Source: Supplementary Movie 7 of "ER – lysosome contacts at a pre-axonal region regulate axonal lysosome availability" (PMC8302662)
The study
The authors alter the shape or position of the ER in cultured rat hippocampal neurons and examine lysosome organisation and transport.

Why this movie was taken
To follow lysosomes live in the soma of neurons at 7 days in vitro, transfected at day 3. The opening section is a control neuron (empty pSuper plasmid); the closing section is a neuron with shRNAs against RTN4 plus DP1, two proteins that shape ER tubules. Whether other sections lie between is unsure. LAMP1-GFP (green) marks late endosomes and lysosomes; SirLyso (magenta) reports active cathepsin D. The paper calls LAMP1-only organelles immature and double-positive ones mature lysosomes; overlap looks white. Left: LAMP1 (top) and SirLyso (bottom) in inverted grey, so signal is dark. Right: enlarged merge, with a small inset adding the cell fill. Spinning-disk confocal; the paper states one frame per second for 300 s, but no clock is printed and playback sampling is unsure. Scale bar 5 µm, on the small panels.

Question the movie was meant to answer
How do the number, size, shape, SirLyso content and movement of lysosomes in the soma compare between the two conditions?

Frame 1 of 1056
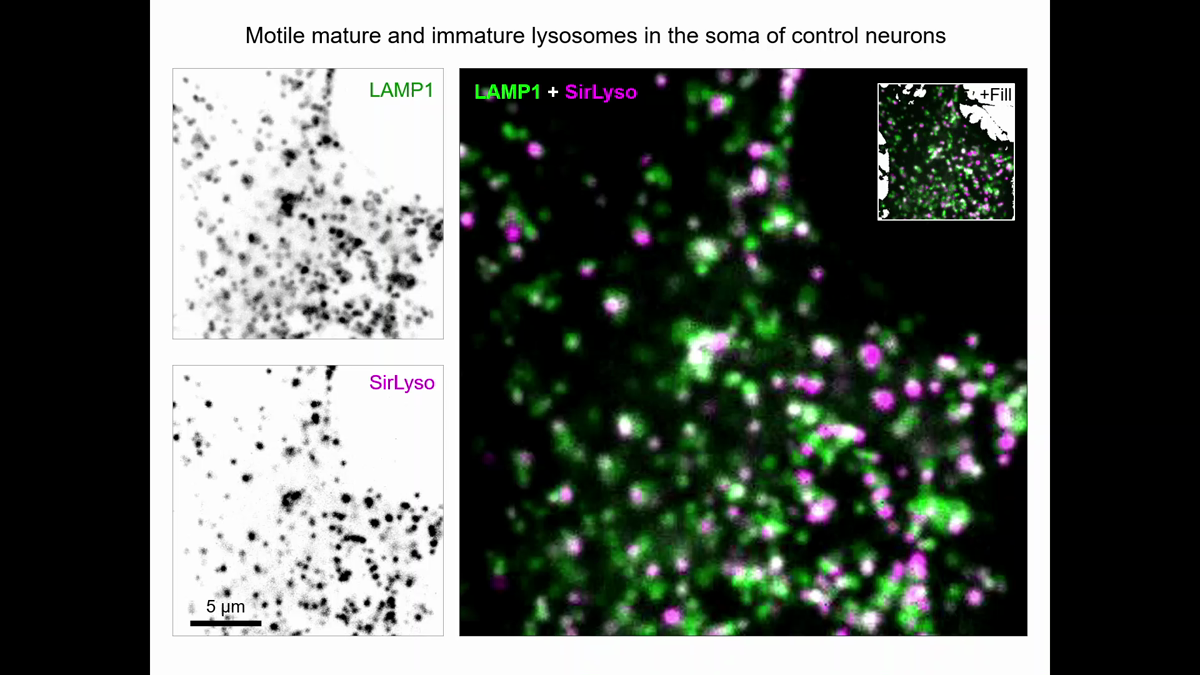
The soma of this control neuron holds a large, mixed population of late endosomes and lysosomes, most of them small and separate. Endosomes normally mature by receiving hydrolases such as cathepsin D and acidifying, while fusion and fission keep their number and size in balance. Kinesins and dynein carry them along microtubules, within the soma and out into neurites. In other cells, ER tubules contact endosomes and can mark where they divide. Depleting RTN4 and DP1, which curve ER membrane into tubules, therefore tests whether ER shape also governs lysosome size, maturation and movement in neurons.

Both maturation states coexist here: many organelles carry LAMP1 alone, while many others also contain active cathepsin D, reported by SirLyso. Most are compact puncta well under a micrometre or so across, near the resolution limit. A few larger patches, such as the one near the middle of the soma, are probably several organelles crowded together. SirLyso-rich lysosomes are denser on one side of the soma, some in short rows that may follow microtubules, and others line up where the soma narrows, probably into a neurite. A few appear almost LAMP1-free, perhaps because they hold little LAMP1-GFP. Motility cannot be judged from one frame.

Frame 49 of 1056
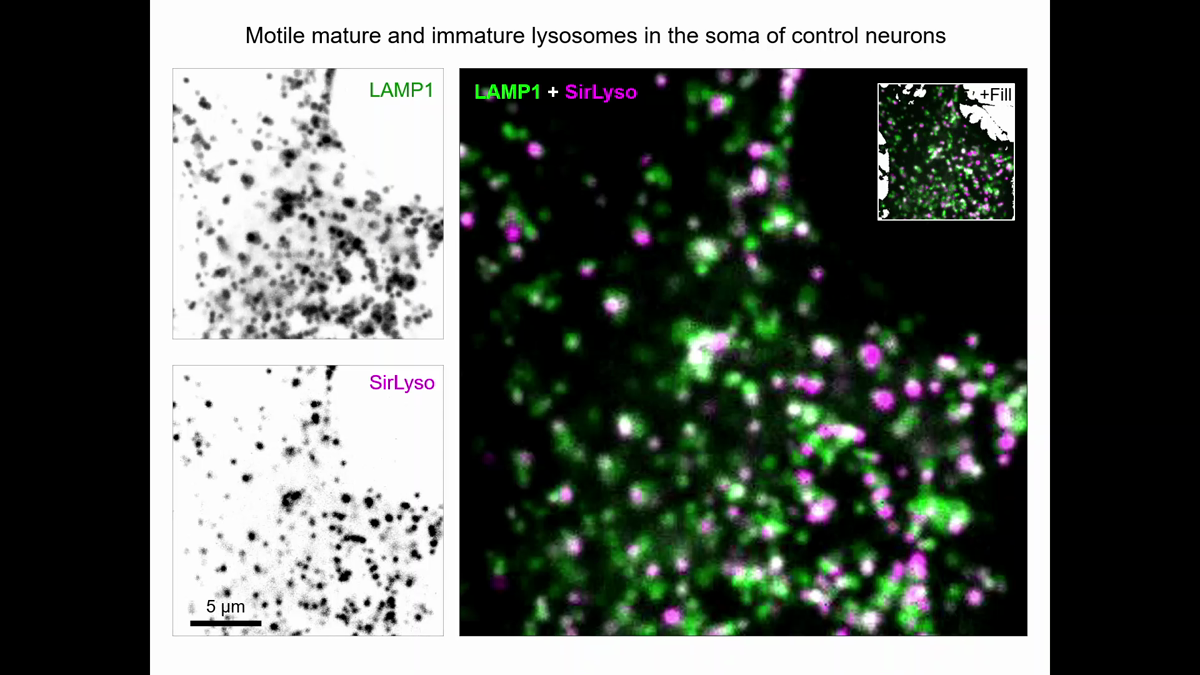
The control lysosomes show no interpretable movement over this interval, because every organelle keeps exactly its place until the last moment. Mature lysosomes hold their rows and clusters down to single SirLyso puncta, as does the merge, so a still image is being shown and its stillness says nothing about motility.

The LAMP1 view then refreshes in a single step, ahead of the others. Most of the original endosomes and lysosomes, including the cluster in mid-soma and those lining the narrowing soma, keep their places. The added LAMP1 signal beside them comes at least partly from a change in display, so it should not be read as new organelles, swelling or fusion. In the lower soma a faint, straight row of LAMP1 spots, part of which could already be made out, now stands out across an emptier area. Small immature organelles lying in file, perhaps along a shared microtubule, would explain it. The two maturation states cannot yet be compared for motility.

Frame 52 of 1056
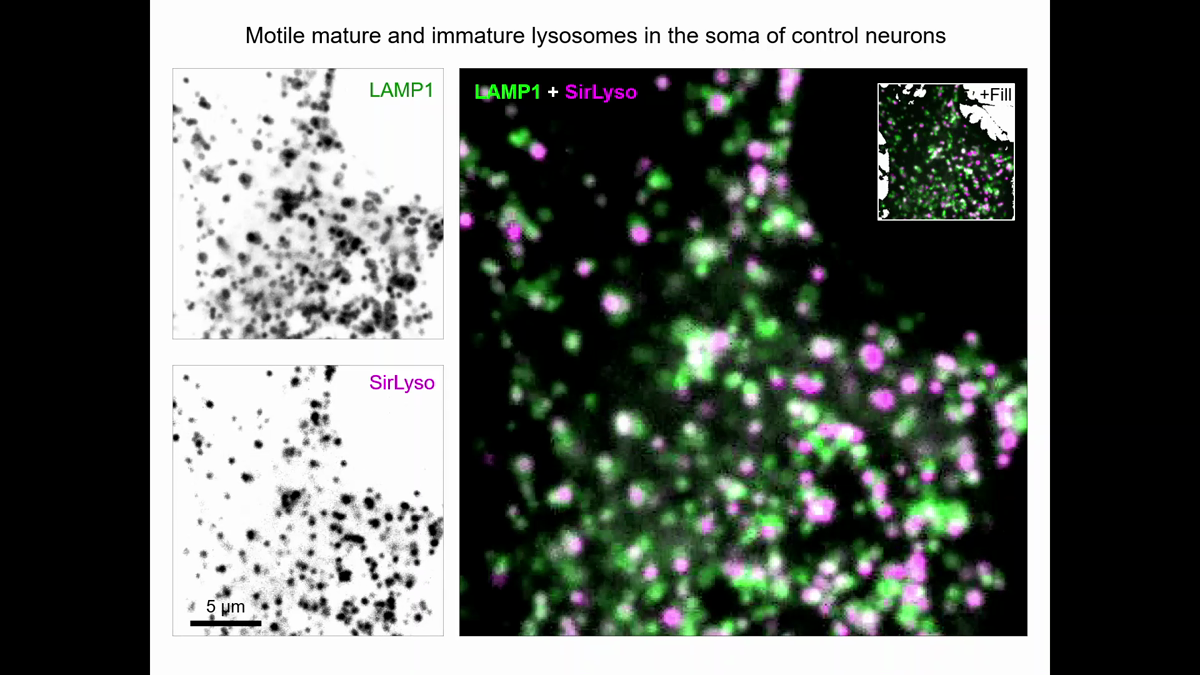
Control lysosomes barely move in this short interval. Isolated SirLyso-positive organelles typically shift by less than 0.1 µm, in different directions, so the whole cell has not drifted and these mature lysosomes probably jiggle around nearly fixed positions. The curved row, the mid-soma cluster and most lysosomes at the narrowing keep their arrangement. Such restricted motion would fit organelles held by crowding, cytoskeletal or ER contacts, or opposing motors, none of which is labelled here.

The faint LAMP1 row in the lower soma persists with its spots in the same places, which fits a file of separate, slow organelles better than one organelle's run. Many weak SirLyso puncta become visible at once throughout the soma, together with a greater haze. A simultaneous gain like this comes with the image update, so neither arrival of mature lysosomes, nor new cathepsin D activity, nor release of lysosomal contents can be inferred from it.

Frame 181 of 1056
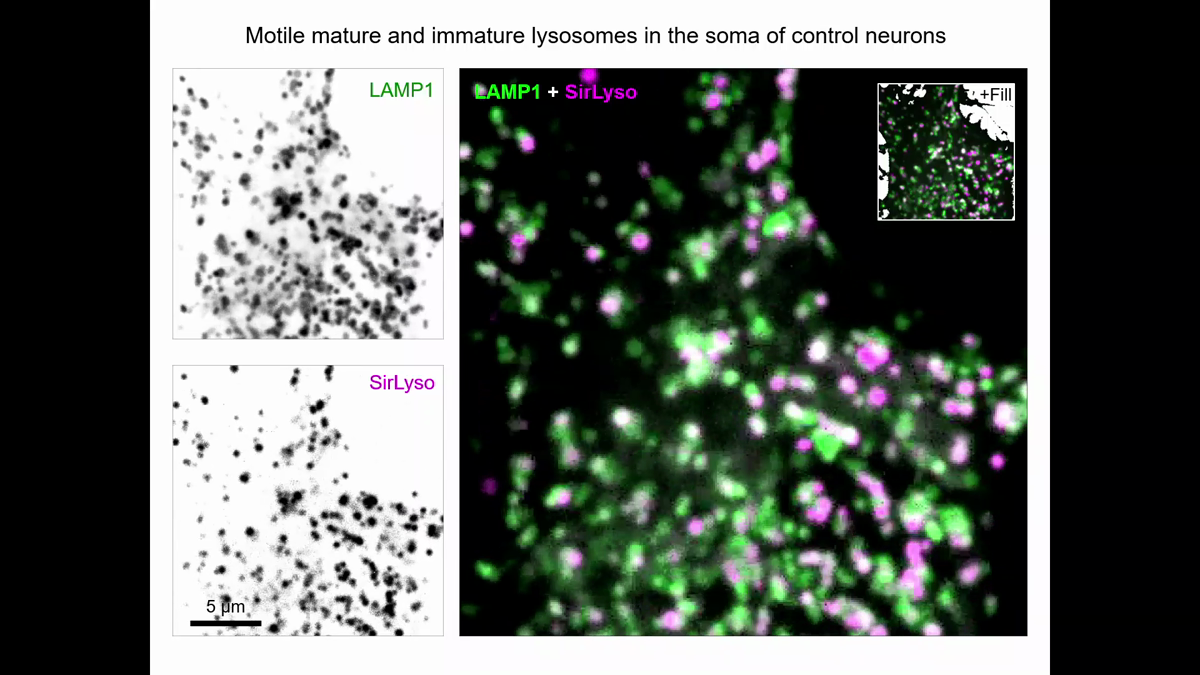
Control lysosomes keep changing neighbours while the soma's overall organisation holds. Mature and immature organelles both take part, mostly through short local movements. A compact LAMP1-rich group in the crowded side of the soma loosens into smaller, separated bodies, so at least part of it was a reversible cluster, not one enlarged organelle. Nearby, SirLyso-positive puncta draw into a short slanting chain that persists, and the curved row straightens while a LAMP1-only patch builds up beneath it. Clustering could explain that patch, but fusion is possible and cannot be resolved here.

Lysosomes lining the narrowing also shift and regroup, whereas the mid-soma cluster and several isolated organelles stay near their places. This mix suggests that motors intermittently move organelles that are otherwise confined, perhaps by contacts or crowding. A SirLyso-bright, LAMP1-poor punctum enters at the field's edge and remains, more likely by arrival than by maturation. Both maturation states remain abundant, with no obvious net change in number.

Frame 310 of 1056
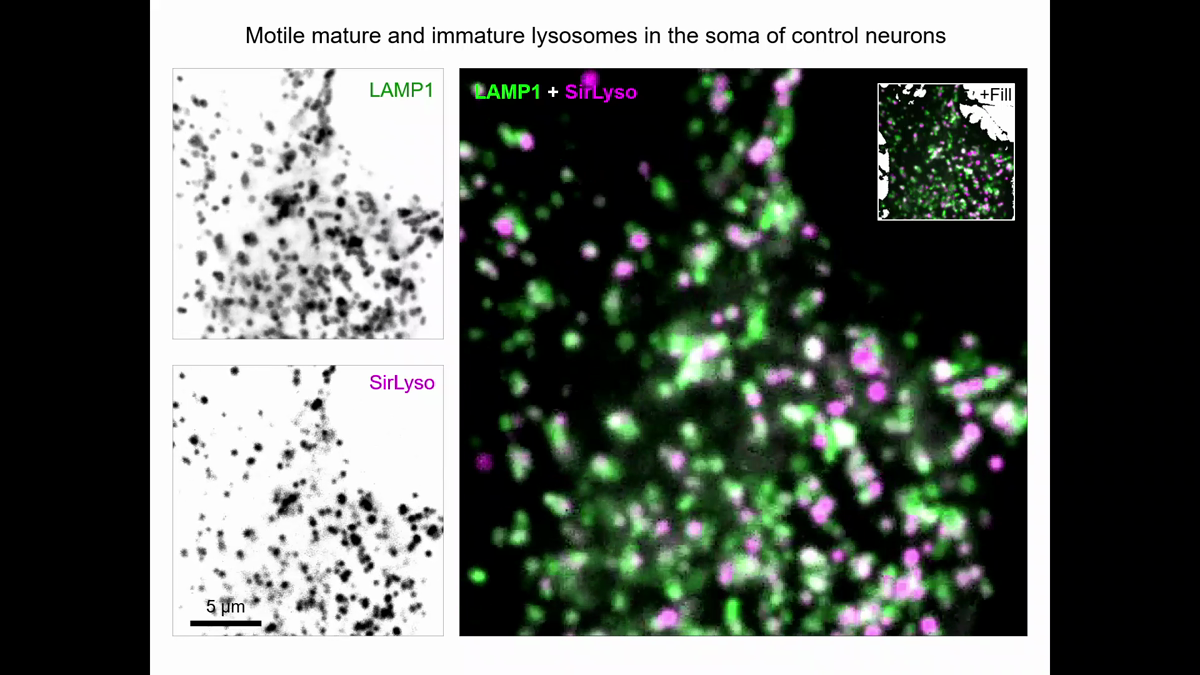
Control lysosomes meet and part repeatedly without building up lasting large bodies. In the crowded side of the soma, two SirLyso-bright lysosomes approach, become hard to tell apart, then separate again as distinct puncta. This looks like a brief contact or overlap in depth, although transient fusion with content exchange ("kiss-and-run," known from other cells) would be too small to resolve.

The straightened row breaks up as one SirLyso-positive part gathers into a compact double-positive body. The LAMP1-only patch beneath it shrinks to a narrow tail. Immature organelles may have dispersed, fused with the mature one, or been drawn into a tubule before fission. The patch's loss argues against a persistent enlarged compartment.

The nearby ring-like group condenses and rearranges, while the mid-soma cluster changes outline without dispersing. In the sparser region, one isolated double-positive lysosome creeps about a micrometre in a mostly consistent direction, compatible with weak motor pulling against tethers. Both maturation states remain abundant.

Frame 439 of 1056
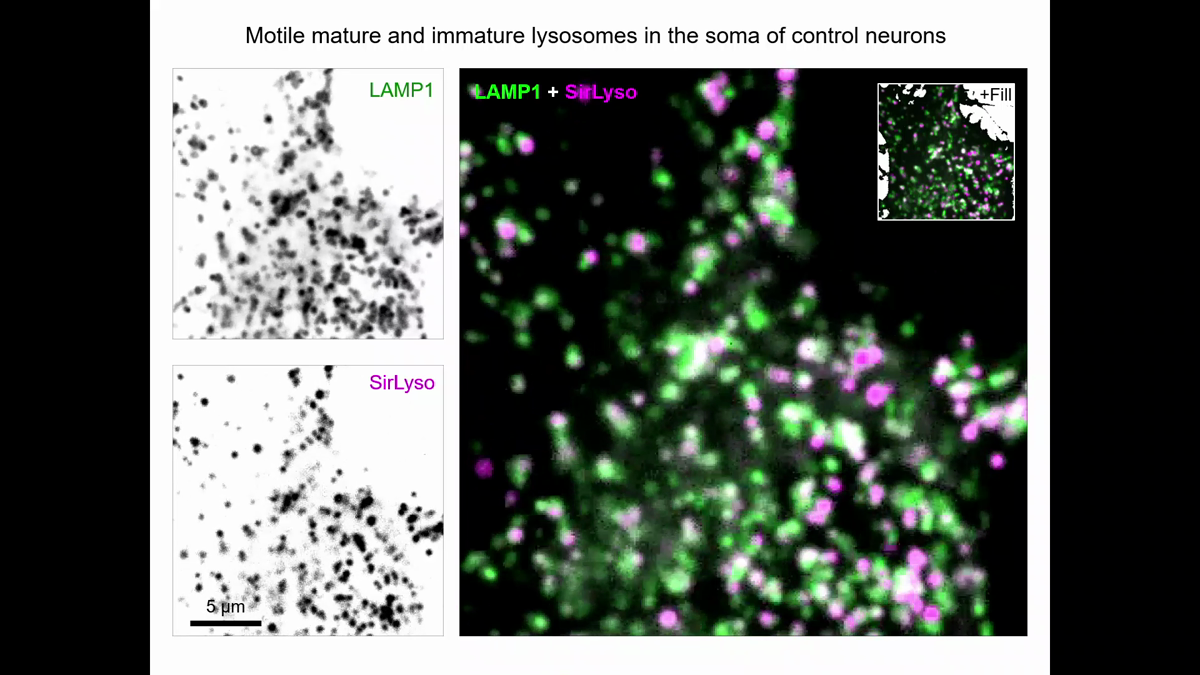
Control lysosomes repeatedly line up and disperse, so their linear arrangements are temporary. From the compact double-positive body, small SirLyso-positive lysosomes draw into a nearly continuous, slanting chain; it holds for much of the interval, then opens into separate puncta, leaving a short tail on the body. A shared microtubule track could align them this way. A tubule joining them is also possible, but the beaded outline and later gaps fit a file of organelles better.

Nearby, a large SirLyso-bright body resolves early into two touching lysosomes. They stay side by side for most of the interval, then overlap into one outline again at its end. Docked or overlapping neighbours explain this better than fission, which should not reverse so readily. A short row beside the mid-soma cluster keeps its order, showing how local the confinement is. The LAMP1-only organelle next to that cluster shortens but gains no clear SirLyso, so proximity to mature lysosomes alone did not mature it.

Along the narrowing, mature lysosomes become more numerous and distinct, probably through transport or movement into focus.

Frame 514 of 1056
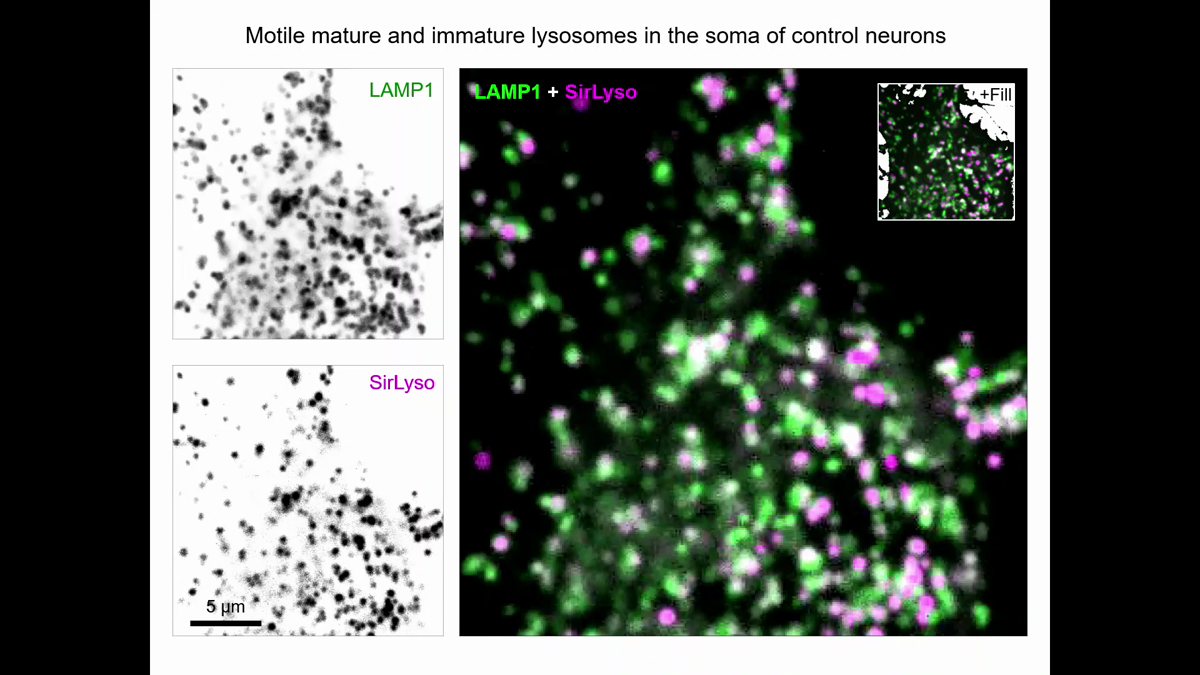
Control lysosomes show two kinds of contact that could precede exchange, but neither clearly ends in fusion. A small SirLyso-bright lysosome closes on a larger mature neighbour early in this interval, and the two become a lobed body that persists. The pair just beside them, newly overlapped, also keeps one elongated outline. Full fusion would normally round such bodies into one, so docking or close apposition is more likely, though slow mixing cannot be excluded.

Beside the mid-soma cluster, the LAMP1-only organelle stretches into a thin, curved extension toward a double-positive lysosome, then shortens back to a compact body with little tail left. A transient tubule pulled by a motor would explain this; small organelles passing in file would look similar.

At the crowded edge of the soma, a large double-positive mass opens into separate mature lysosomes, again a reversible cluster. Nearby, a SirLyso-bright, LAMP1-poor lysosome stands out late and travels about 0.7 µm, probably by short-range transport. The image then stops changing, so its final stillness is not arrest and the contacts cannot be followed further.

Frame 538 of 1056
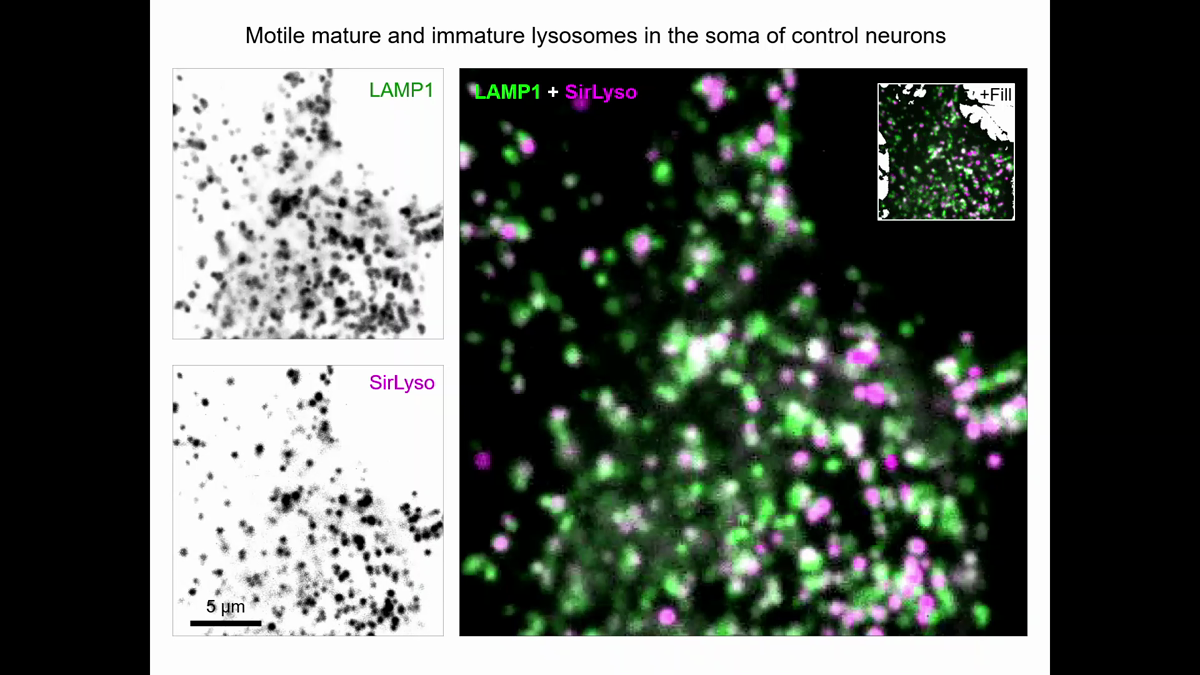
No lysosome visibly moves, changes shape or changes its SirLyso content over this interval: the lobed double-positive pair, the LAMP1-only organelle beside the mid-soma cluster and the files along the narrowing all stay exactly as they were. Crowding or tethering would not immobilise every organelle at once, including isolated ones that drifted earlier, so the recording is probably held on its last control image. The stillness says nothing about arrested transport, and it adds no time for judging whether the docked pair fuses.

The control soma therefore ends as it began, with abundant small, mostly separate organelles in both maturation states. Their clusters and rows formed and dispersed without an obvious net build-up of large bodies. That is the baseline against which neurons lacking RTN4 and DP1 can be judged.

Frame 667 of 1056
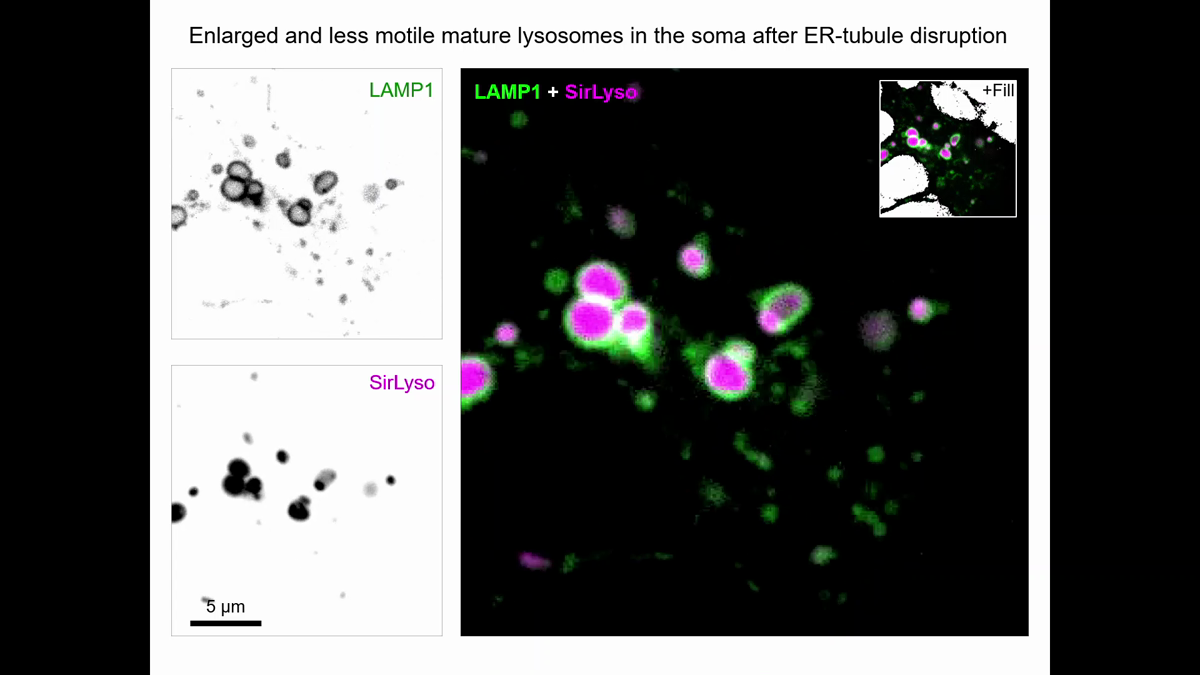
In this neuron, with ER tubules disrupted, mature lysosome membrane and cathepsin D activity are concentrated in a few swollen bodies: about 25 SirLyso-positive objects can be picked out, against about 150 in the control field. The largest are nearly 2 µm across, big enough to resolve LAMP1 as a rim around a SirLyso-filled lumen. ER contacts promote endosomal tubule fission in other cells, and loss of the spastin–IST1 machinery at those contacts enlarges lysosomes, in neurons too [PMC5412567]. Impaired fission with continuing fusion could therefore explain fewer, larger lysosomes; osmotic swelling could also contribute. Their strong SirLyso signal argues against a general failure to activate cathepsin D.

The large lysosomes mostly stay in place, three of them pressed together with LAMP1-rich boundaries, so they are docked without full fusion. Beside them, a small round mature lysosome touching a large one slides round and tucks against its rim without merging. The elongated lysosome tilts slightly, keeping a SirLyso-bright spot at one end that may be another small attached neighbour. Small, faint LAMP1-only organelles continually rearrange, so transport has not stopped. A SirLyso-positive, LAMP1-poor body enters a thin process below the soma midway and halts there, by transport.

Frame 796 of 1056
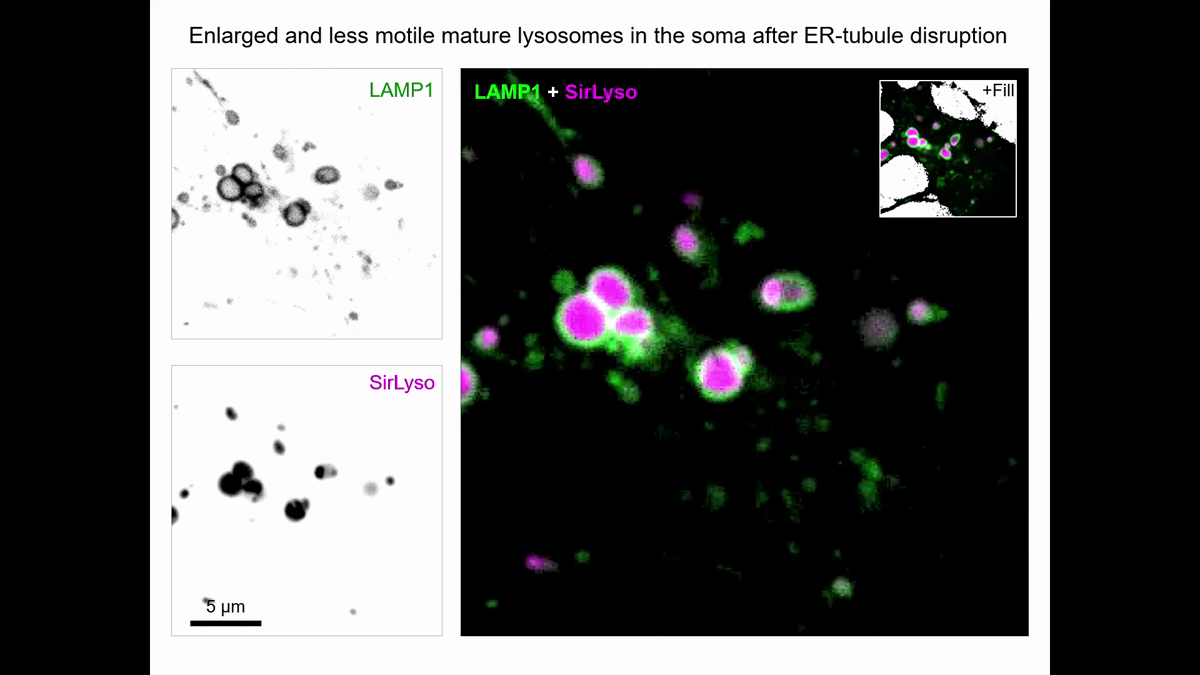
Disrupting ER tubules has not immobilised mature lysosomes here; the smaller ones make directed runs. The swollen trio only pivots slightly, its members keeping LAMP1-rich boundaries and separate lumens, so docking still does not lead to full fusion. Meanwhile a smaller SirLyso-positive lysosome above the trio holds its place, with a LAMP1-only partner pressed against it for much of the time. Near the end the partner is gone, and the lysosome travels continuously for nearly 2 µm behind a long, thin LAMP1 strand, as if a motor drew out membrane and the body followed along a microtubule. In another cell type, swelling lysosomes slowed their diffusion but not their active transport [PMC3908945], so drag alone need not explain why the trio stays put; crowding or tethers could add to it.

The neighbouring mature lysosome dims and brightens twice in the same area, better explained by movement through the focal plane than by cathepsin D switching on and off. A small SirLyso-positive, LAMP1-poor body runs 3–4 µm in from the field's edge, with a thin LAMP1 thread alongside its path, and stops next to this neighbour. The elongated lysosome turns but keeps its SirLyso-rich end, so contents are not visibly mixing there, consistent with a docked neighbour or an internal subcompartment.

